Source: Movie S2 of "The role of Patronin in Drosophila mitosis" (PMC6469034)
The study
The authors use cultured Drosophila S2 cells to ask where Patronin, the only fly member of the CAMSAP family of microtubule minus-end binding proteins, is found during cell division and what it does there. They combine fixed-cell staining, live imaging and RNAi.

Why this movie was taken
It is part of the live imaging of Patronin at successive mitotic stages; this cell is followed from anaphase to telophase. It is a living S2 cell with no RNAi treatment, from a stable line expressing copper-induced Patronin isoform A-GFP (green) and mCherry-α-tubulin (red, microtubules). Cells were plated on concanavalin A-coated coverslips and imaged on a confocal microscope (63× oil lens). The three panels appear to be the same cell: green channel, red channel and merge. There is no DNA dye; the authors identify the chromosomes as dark spots in the green background. 36 frames; the caption says elapsed time (min:sec) is printed at the top, but it is not visible in the frames checked, so the interval is unknown. Scale bar 5 µm.

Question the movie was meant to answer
Where is Patronin relative to the microtubules, and does its distribution change between anaphase and telophase?

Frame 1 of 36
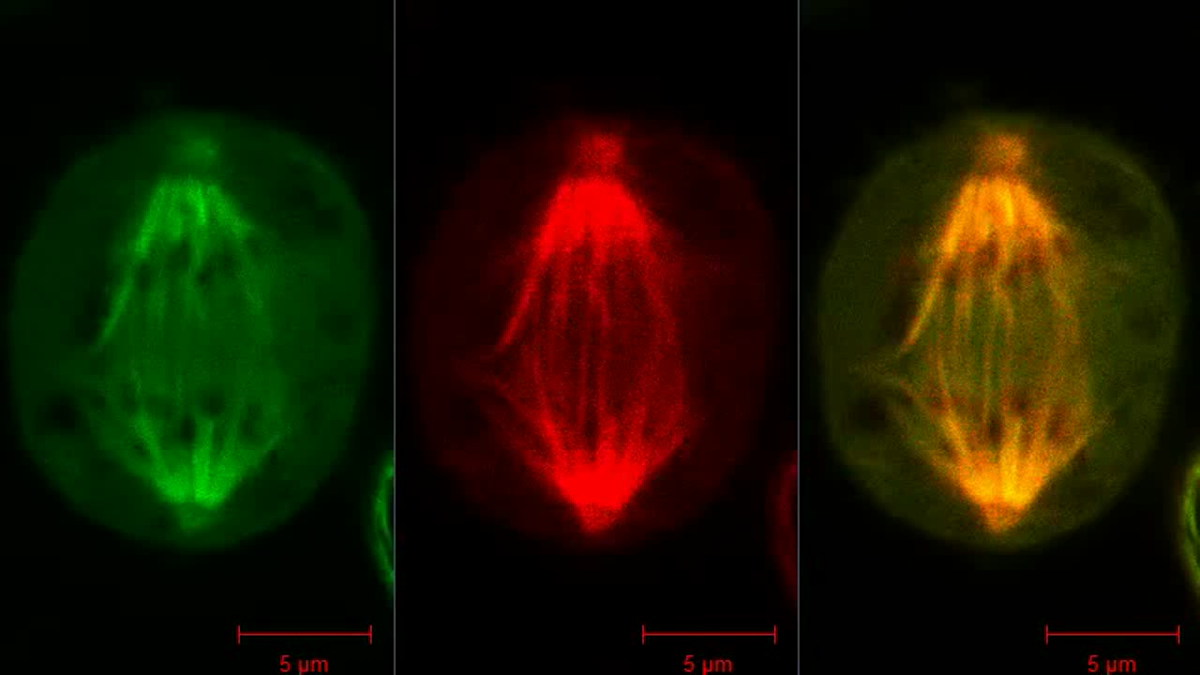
This S2 cell is in anaphase, pulling its sister chromosomes apart before it divides. In the spindle, microtubule minus ends are concentrated toward the poles. Kinetochore fibres link chromosomes to the poles, interpolar microtubules span the gap and will form the central spindle, and asters reach the cortex. In other work, Patronin binds and protects minus ends against kinesin-13; in fly embryos this protection takes hold after cyclin B is degraded, stops minus-end loss at the poles and so lets sliding interpolar microtubules elongate the spindle in anaphase B (PMC5192431). The movie asks whether Patronin stays with polar minus ends or moves as the central spindle matures.

The chromatids have already separated: chromosome-sized dark spots in the Patronin-GFP background form two sets roughly 6 µm apart, each at the ends of short, thick kinetochore fibres. The cell is still round with no furrow, although peripheral bundles from both poles converge near one side of the equatorial cortex, probably where furrow signalling will act.

Patronin lines the polar fibres and is strongest there, but only faintly marks the interpolar bundles. At the outer knob of tubulin beyond one pole, presumably the centrosome, it is comparatively weak. Its enrichment partly follows microtubule density, and tubulin is saturated at the poles, so selective minus-end binding cannot be inferred yet; induced expression may also extend lattice labelling.

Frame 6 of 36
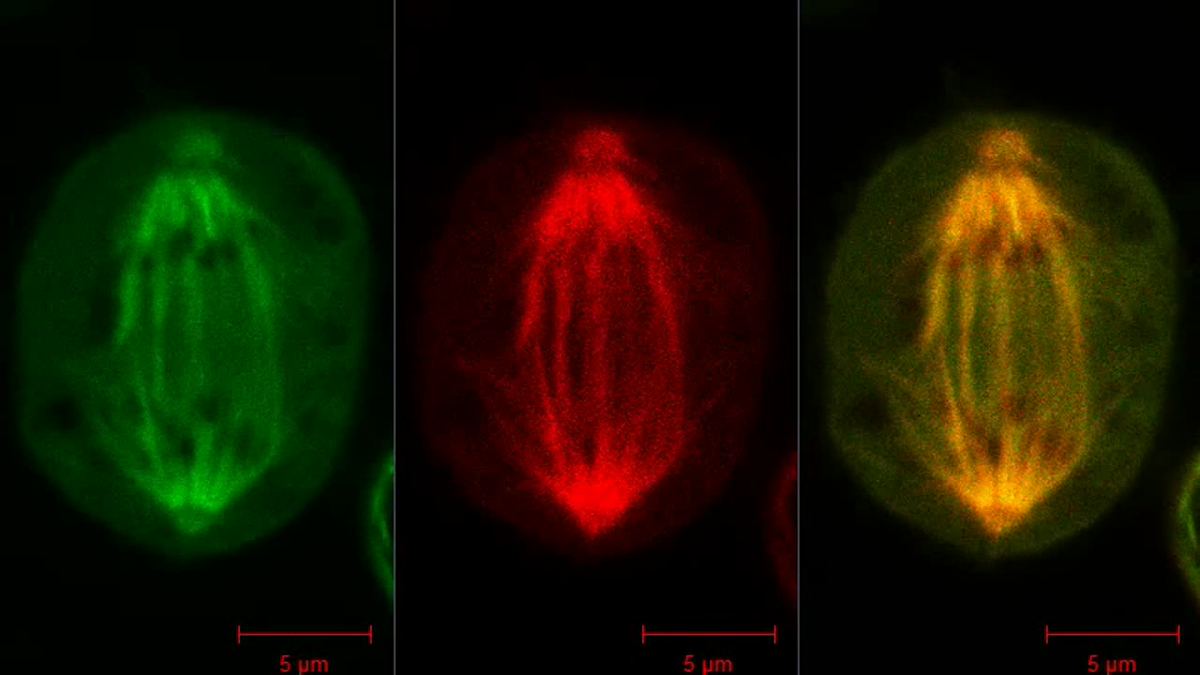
The cell is still in anaphase, moving chromatids poleward while it gathers interpolar microtubules into fewer, thicker bundles. The chromosome-sized dark spots are now roughly 7 µm apart, and the kinetochore fibres have shortened in both halves. The poles have separated by only about 0.3 µm, so most of this movement is anaphase A, probably through kinetochore fibre depolymerisation at one or both ends.

Between the chromatid sets, the fine array has coalesced into a few continuous tracks, and the long peripheral bundle has swung inward. Antiparallel crosslinking, in other systems by PRC1/Feo and kinesins, probably drives this zippering. The sides of the cell are slightly flatter, but no furrow has formed.

Patronin now marks these interpolar bundles more clearly relative to the poles, though polar fibres remain strongest. Tubulin thickens along the same tracks, so this may be lattice binding along denser bundles rather than relocation of minus ends. Tubulin turns grainier partway through one frame's scan and Patronin-GFP follows, with little change in mean tubulin signal, suggesting an acquisition change rather than microtubule loss.

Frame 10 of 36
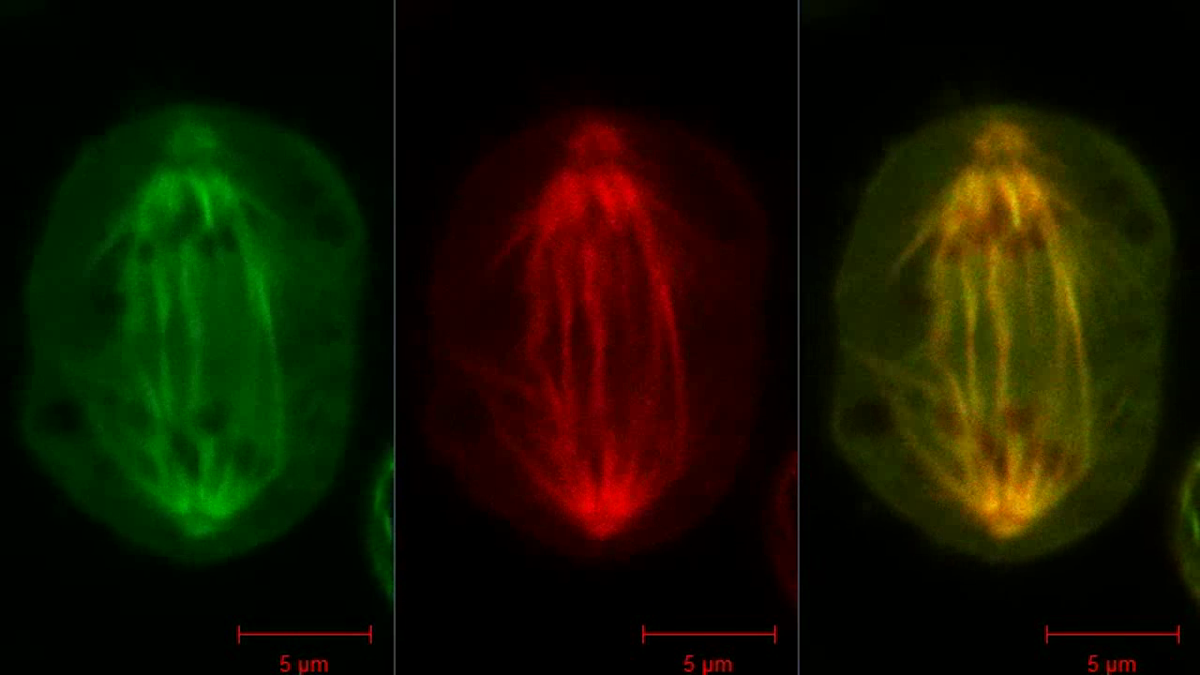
The cell keeps moving its chromatids apart at the same pace while it remodels its microtubules. The two sets of dark chromosome spots are now about 7.5 µm apart, a gain of nearly 1 µm, and the poles have separated by about 0.4 µm. Chromatid-to-pole movement and spindle elongation therefore run together, each supplying roughly half of this step; in other S2 cells anaphase A and B are also synchronous (PMC3080273).

Between the sets, the interpolar microtubules consolidate into a few sharper bundles, probably as antiparallel overlaps are crosslinked. Astral fibres also become more prominent, angling from the upper pole toward the cortex and from the lower pole toward the equatorial side. In other cells, such fibres help position the furrow. Here the cell has narrowed slightly at the equator and its flanks are flatter, but no distinct furrow has formed.

Patronin follows these bundles and still coats the polar fibres, leaving the outer knob comparatively dim. It is brightest on the bundle segments of the upper half and dips toward the equator, but tubulin dips there almost as much. This still fits lattice association better than relocated minus ends. Both signals are smooth again, supporting an acquisition cause for the earlier graininess.

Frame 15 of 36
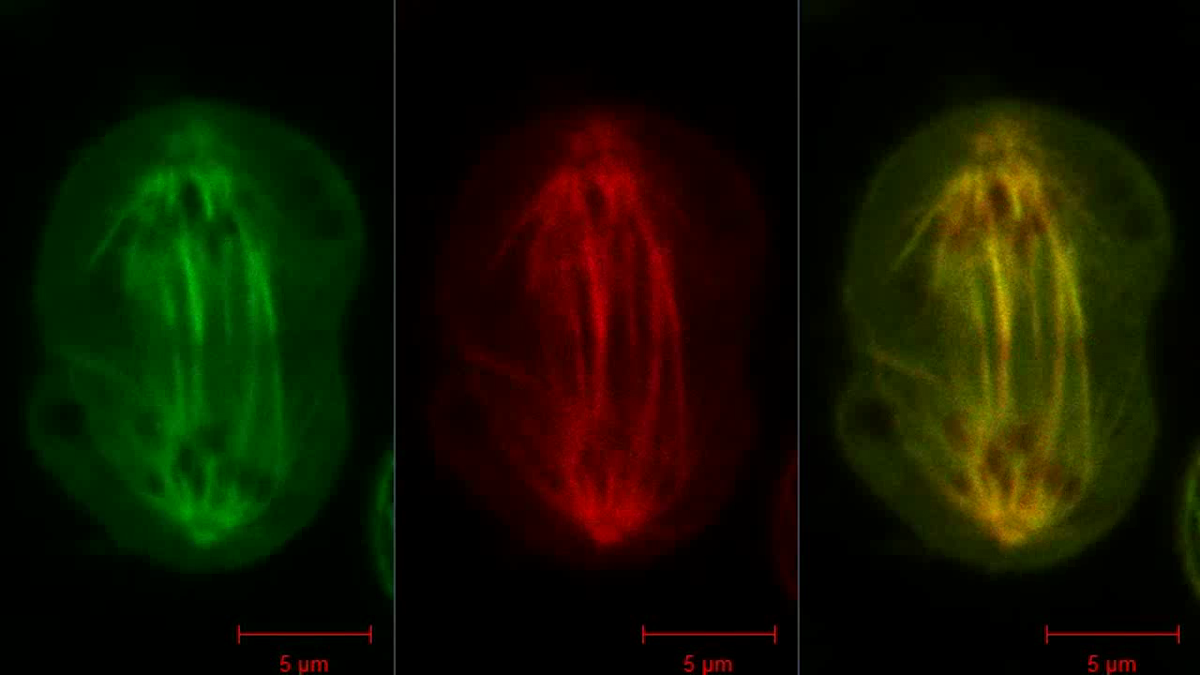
The cell has begun cytokinesis: its cortex is drawing inward at the equator on both flanks, each now indented by roughly half a micrometre or slightly more, and the waist has narrowed by about 1 µm. An actomyosin ring probably drives this, triggered by RhoA signalling from the central spindle and astral microtubules; a tubulin fibre from the lower half runs to the equatorial cortex at one indented flank, and in other S2 cells such plus-end contacts activate RhoA (PMC6398982). The chromosome sets move a further 1 µm apart, to roughly 8.5 µm, while the poles separate by about 0.4 µm, so furrowing starts with both anaphase A and anaphase B still under way.

Interpolar microtubules become prominent compared with the polar fibres, which dim in both channels, probably through kinetochore-fibre disassembly and some bleaching.

Patronin now brightens on the bundle segments in the upper half and falls about threefold toward the equator, where tubulin falls only about twofold and stays continuous. This weakens my earlier reading of simple lattice labelling: Patronin no longer just follows tubulin density. It may be tracking minus ends within each half-spindle, or be kept out of antiparallel overlaps by crosslinkers. The lower half shows this less clearly, perhaps because its bundles leave the focal plane.

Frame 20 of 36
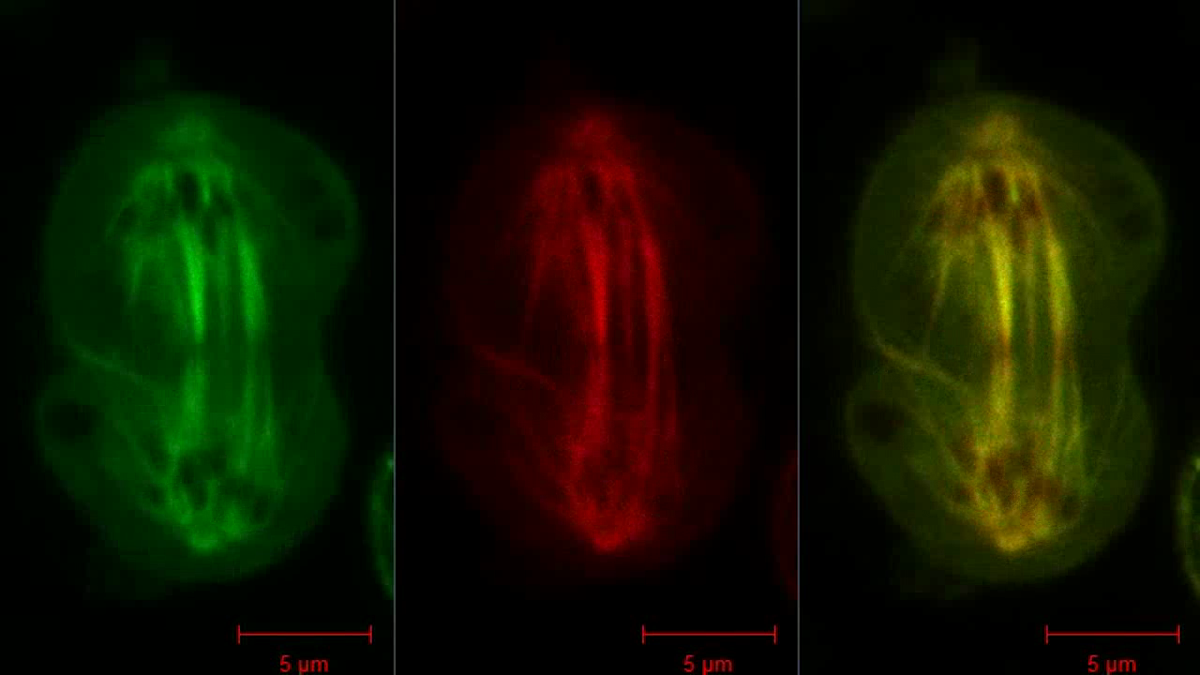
The cell continues to constrict from both flanks, narrowing its waist by roughly another micrometre, so the contractile ring is probably acting around much of the equator. A tubulin fibre from the lower half, also carrying Patronin, still runs to the cortex at one indented flank, consistent with microtubules guiding RhoA activation there. The chromosome sets gain another 1 µm and the poles about 0.5 µm, so chromatid-to-pole movement and anaphase B both continue during ingression.

The central spindle compacts into two main tracks, while the polar fibres of the upper half dim further. Patronin brightens on the lower segment of the main bundle as well as the upper one, leaving a Patronin-poor gap about 1 µm wide near the furrow plane, where tubulin is thinner but continuous. The pattern I could not resolve in the lower half is therefore now visible on both sides.

This strengthens the case for redistribution toward the interior minus ends of central spindle microtubules, with antiparallel overlaps in the gap. Exclusion by crosslinkers such as Feo, or by kinesins, could also produce it, and neither is labelled here.

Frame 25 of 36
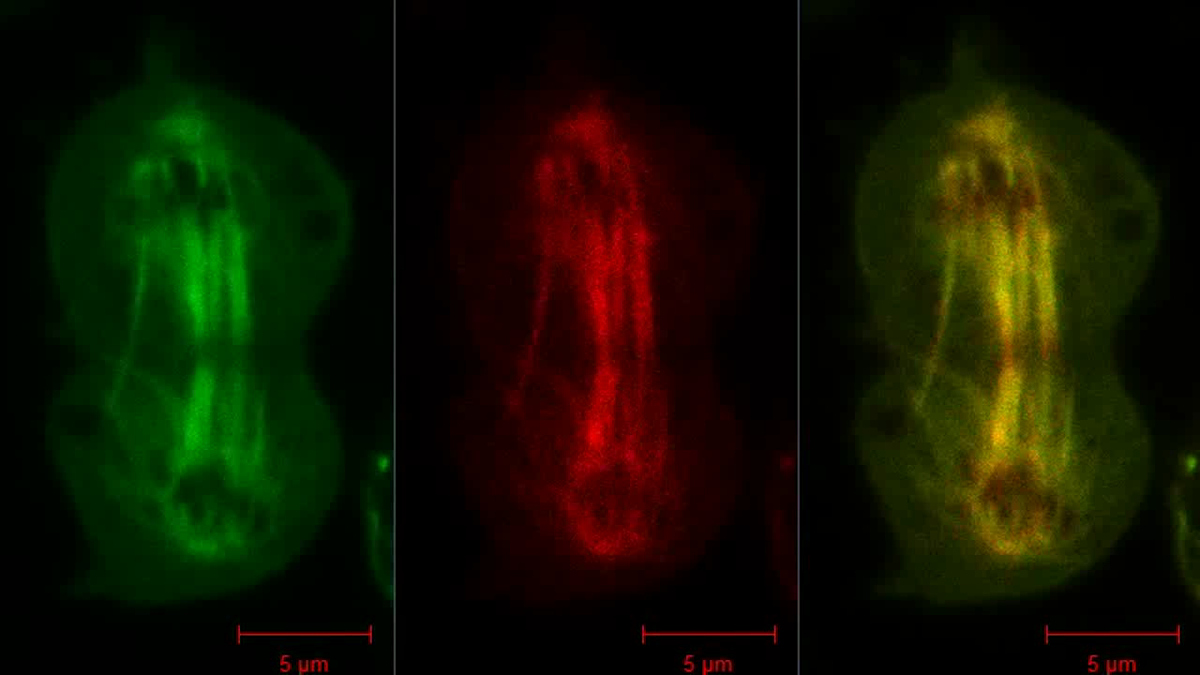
The cell is moving from late anaphase toward telophase. Its furrow narrows the waist by a further 1.4 µm or so while the poles separate by only about 0.3 µm. The chromosome sets still move about 1 µm farther apart, so most of that is movement toward the poles during ingression. They cluster into compact masses, the lower one cupped by microtubules, and the polar fibres thin.

Patronin now ends at nearly the same plane on several parallel bundles, leaving an aligned gap at the furrow that tubulin crosses, though more weakly in places. Such alignment suggests that overlaps are being brought into register, probably by crosslinkers and kinesins. It supports Patronin occupying the flanking half-spindle segments, but exclusion from overlaps remains possible.

Beside the furrow, a fibre from the upper half grows 2–3 µm past the equator, crosses the lower-half fibre, whose cortical end fades, and reaches a second fibre angling up from the lower pole. In other S2 cells, crossing equatorial microtubules are bundled into cortical 'midzone satellites' (PMC6398982), and this may be one. Patronin is strong on its upper part but weak as it nears the equator, where its tubulin stays bright, repeating the central spindle pattern. Tubulin's stepwise brightening is probably an acquisition change rather than polymerisation.

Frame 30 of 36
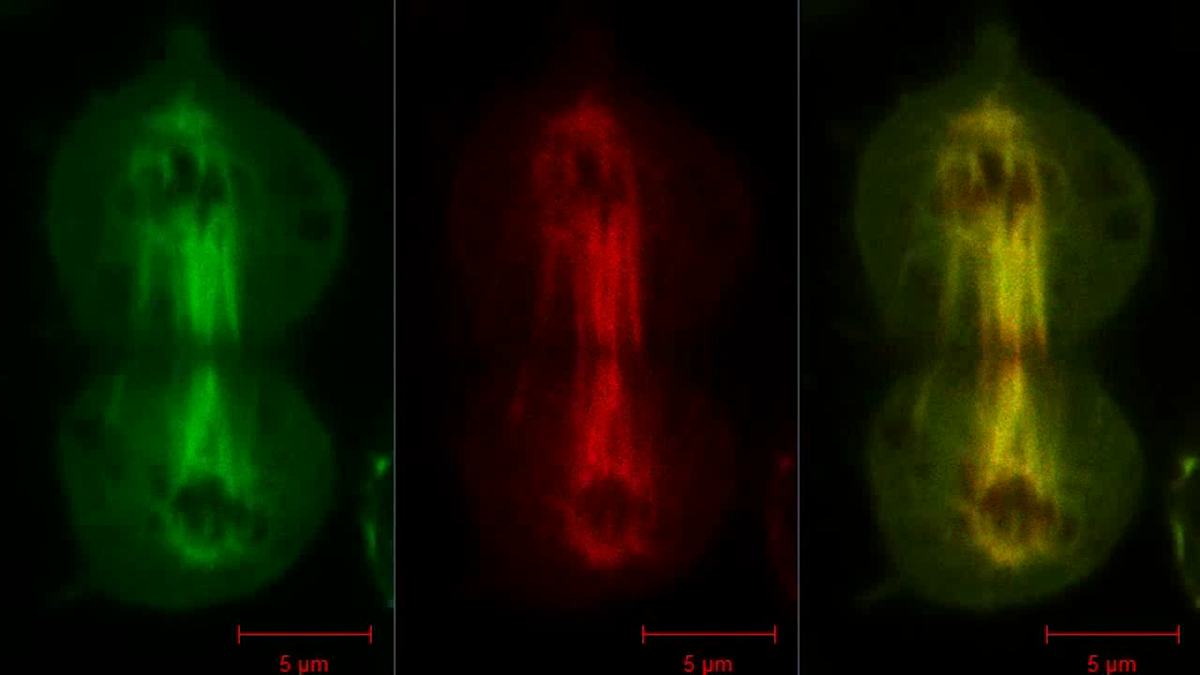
The furrow keeps pulling inward and sharpens into a cleft, narrowing the waist by roughly another 1.5 µm. The poles and the chromosome sets each move about half a micrometre farther apart, so spindle elongation now accounts for most of the remaining separation. The cell is entering telophase, and its lower half rounds into a distinct daughter. The closing contractile ring probably gathers the central spindle: the lower bundles converge at the furrow but splay around their chromosome mass, and the upper bundles pack together.

Patronin still drops sharply on either side of the furrow plane, so the gap survives this compaction. Tubulin also dips there but crosses on the main bundles, so Patronin falls more than tubulin does. That fits flanking minus ends or exclusion from overlaps, although fewer microtubules may contribute.

The peripheral fibre, already Patronin-poor near the equator, loses most of its tubulin there within a single frame step as the furrow reaches it, leaving segments in both halves that carry both proteins. Such an abrupt loss suggests breakage, disassembly or displacement out of focus, rather than Patronin alone leaving.

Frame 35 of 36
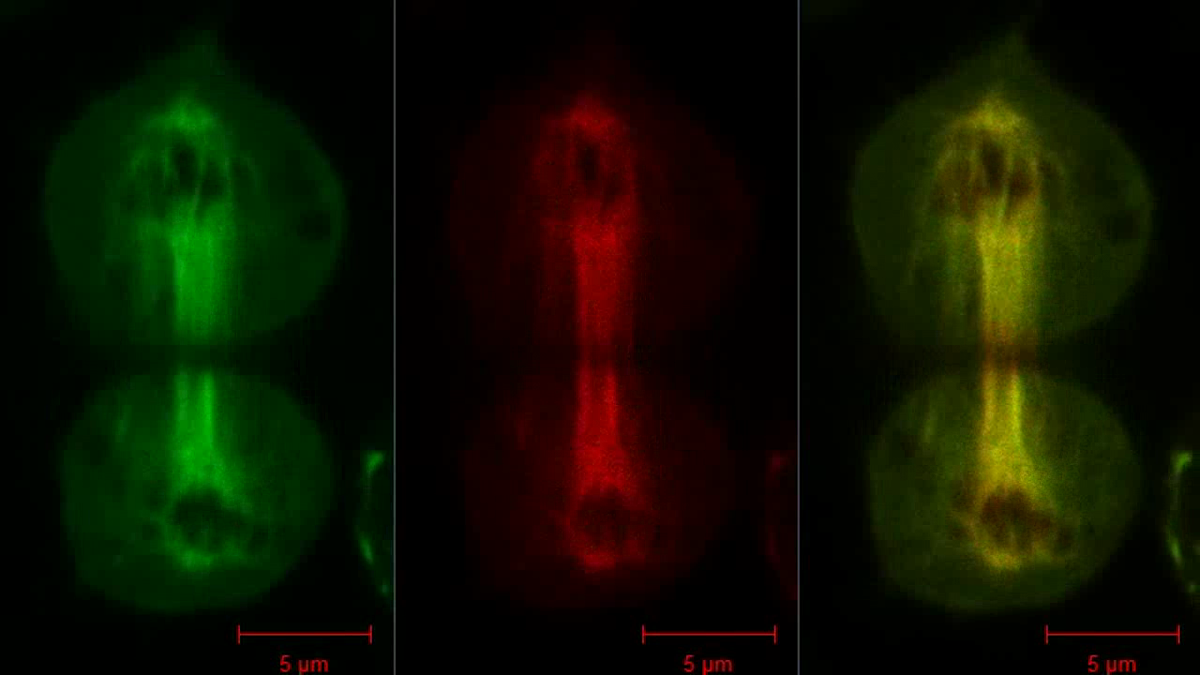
The cell continues into telophase, packing its central spindle into one compact bundle as the cleft deepens around it and the waist narrows by roughly another 1.5–2 µm. The upper bundles merge gradually into a nearly continuous column, while the lower ones change from converging obliquely to running as two close, parallel tracks about 1.5 µm across next to the furrow. The closing ring probably presses them together while crosslinkers hold them, a step toward a midbody, although no single compact midbody has formed. The poles separate by only about 0.3 µm and the chromosome masses by slightly more, and microtubules around the lower chromosome mass thin.

Patronin remains on both flanking segments, with a gap of roughly 1 µm between them. The gap's lower edge stays sharp, while its upper edge softens, perhaps through slight defocus. Tubulin also dims there, as does the cytoplasmic signal, so furrow thinning contributes to much of the dip. Peak Patronin in the gap falls to roughly 30% of its flanking level and tubulin to 40–50%, so Patronin remains the more depleted, but only moderately. Patronin also coats long stretches of the flanking bundles, so the movie cannot separate clustered minus ends from lattice binding excluded at overlaps.

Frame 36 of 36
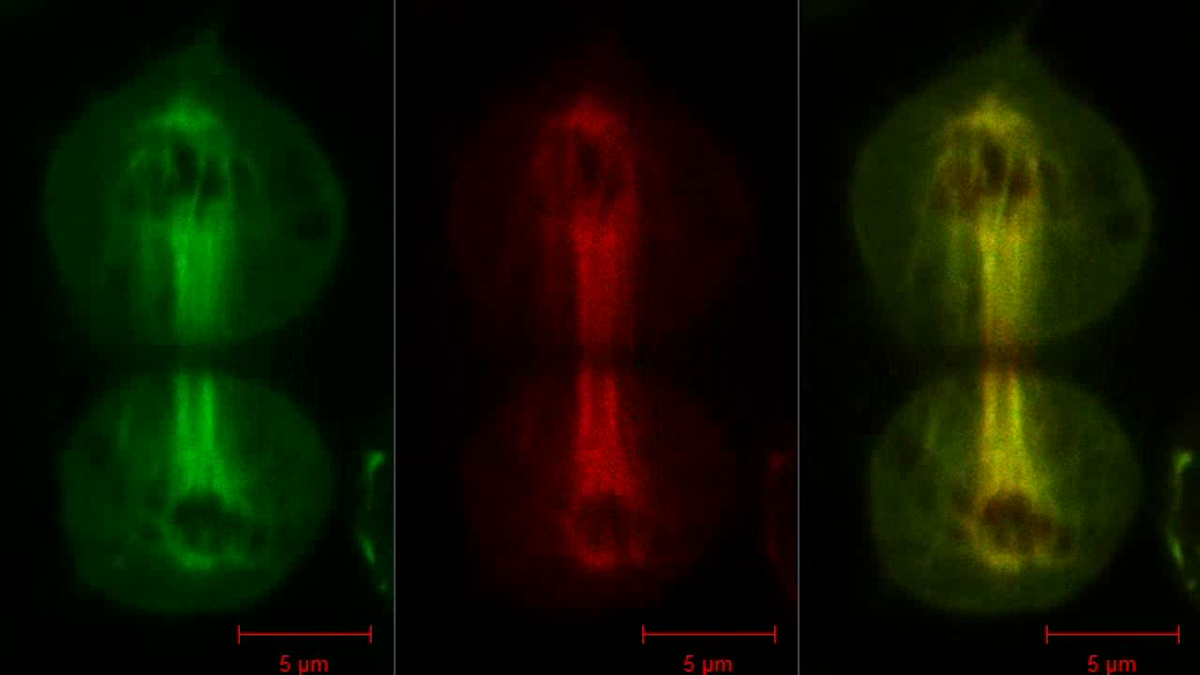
The cell does not visibly change over this last single-frame step. The furrow, the two chromosome masses and the central spindle hold their positions, and the slightly clearer separation of the two lower tracks is within frame-to-frame flicker. Ingression and bundling are therefore slow relative to the frame interval, and the movie ends in telophase before a compact midbody forms.

Patronin keeps its late pattern: it coats both flanking segments of the central spindle, remains around the poles, and is weakest at the furrow, where tubulin is also dim but less depleted. Over the whole movie, then, its strongest signal has shifted from the polar fibres to the interior central spindle, leaving an equatorial gap. This is consistent with minus ends in each half-spindle, but without markers for microtubule ends or overlap crosslinkers, exclusion from antiparallel overlaps remains equally possible.

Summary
An S2 cell separates its sister chromatids and then rebuilds its spindle into a central spindle that spans the closing furrow. Times are frame numbers because the interval is unknown. In frames 1–10, kinetochore fibres shorten while fine interpolar microtubules coalesce into thicker bundles, probably through antiparallel crosslinking. Both flanks are furrowing by frame 15, and the furrow deepens into a cleft by frame 30. Meanwhile polar fibres thin and the bundles pack together. Telophase ends the movie without a compact midbody.

Chromosome sets separate steadily, without a pause, from roughly 6 to 12 µm, and poles from roughly 15 to 17.7 µm, outer edge to outer edge. Anaphase A therefore supplies slightly more than half of the movement and anaphase B nearly 3 µm, and much of both accompanies furrowing. In other S2 cells anaphase A and B are likewise synchronous (PMC3080273).

Patronin first dominates on polar fibres, then brightens on interior bundles on both sides of the equator. In other work it protects minus ends; here it could stabilise central spindle microtubules, but no perturbation tests that.

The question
The movie answers this partly. Patronin's location and its change are clear, but the mechanism is not. In frame 1, Patronin lies mainly on polar fibres and only faintly on interpolar bundles. By frame 10 it follows those bundles, brightest in the upper half, with an equatorial dip that nearly matches tubulin's. By frame 15 Patronin falls about threefold at the equator while tubulin falls about twofold, and by frame 20 it is strong on both half-spindle segments. The gap persists in frames 30 and 36, roughly 1 µm wide, but tubulin dims there too: at the end Patronin's peak falls to about 30% of its flanking level and tubulin's to about 40%. Patronin remains near the poles and chromosome masses. This fits enrichment at interior minus ends, but exclusion from antiparallel overlaps fits equally well. Overexpression, bleaching, stepwise acquisition changes and focus limit quantitative comparison.

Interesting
1. Chromatids keep approaching the poles after furrowing begins: in frames 15–25 the chromosome sets gain about 2 µm but the poles less than 1 µm. Kinetochore-fibre shortening may overlap cytokinesis. Confidence is moderate because the chromosomes are unlabelled and may tilt in depth. Histone and centrosome markers, imaged in three dimensions, would separate anaphase A from B.

2. A fibre from the upper half grows past the equator (frames 20–25), crossing a lower-half fibre that runs to the indented cortex. Patronin is weak on its equatorial part while tubulin there is still bright, and that part then loses its tubulin abruptly as the furrow arrives (frames 28–29). It may be a cortical 'midzone satellite' of crossing microtubules, as described in other S2 cells (PMC6398982). Confidence is low, since breakage or defocus could explain the loss. RhoA and Feo reporters, with laser cutting of the fibre, would test this.

3. The upper pole's outer knob is dim in Patronin relative to the polar fibres in frame 1, but becomes a bright cap by frames 30–36. Patronin there rises after frame 20, but tubulin rises with it, and the knob's Patronin-to-tubulin ratio compared with the bundles hardly differs between the first and last frames. Microtubules gathering at the pole, or shortened fibres merging with the knob, therefore explain it as well as minus-end accumulation. Confidence in selective accumulation is low. A centrosome marker and endogenously tagged Patronin would distinguish these.

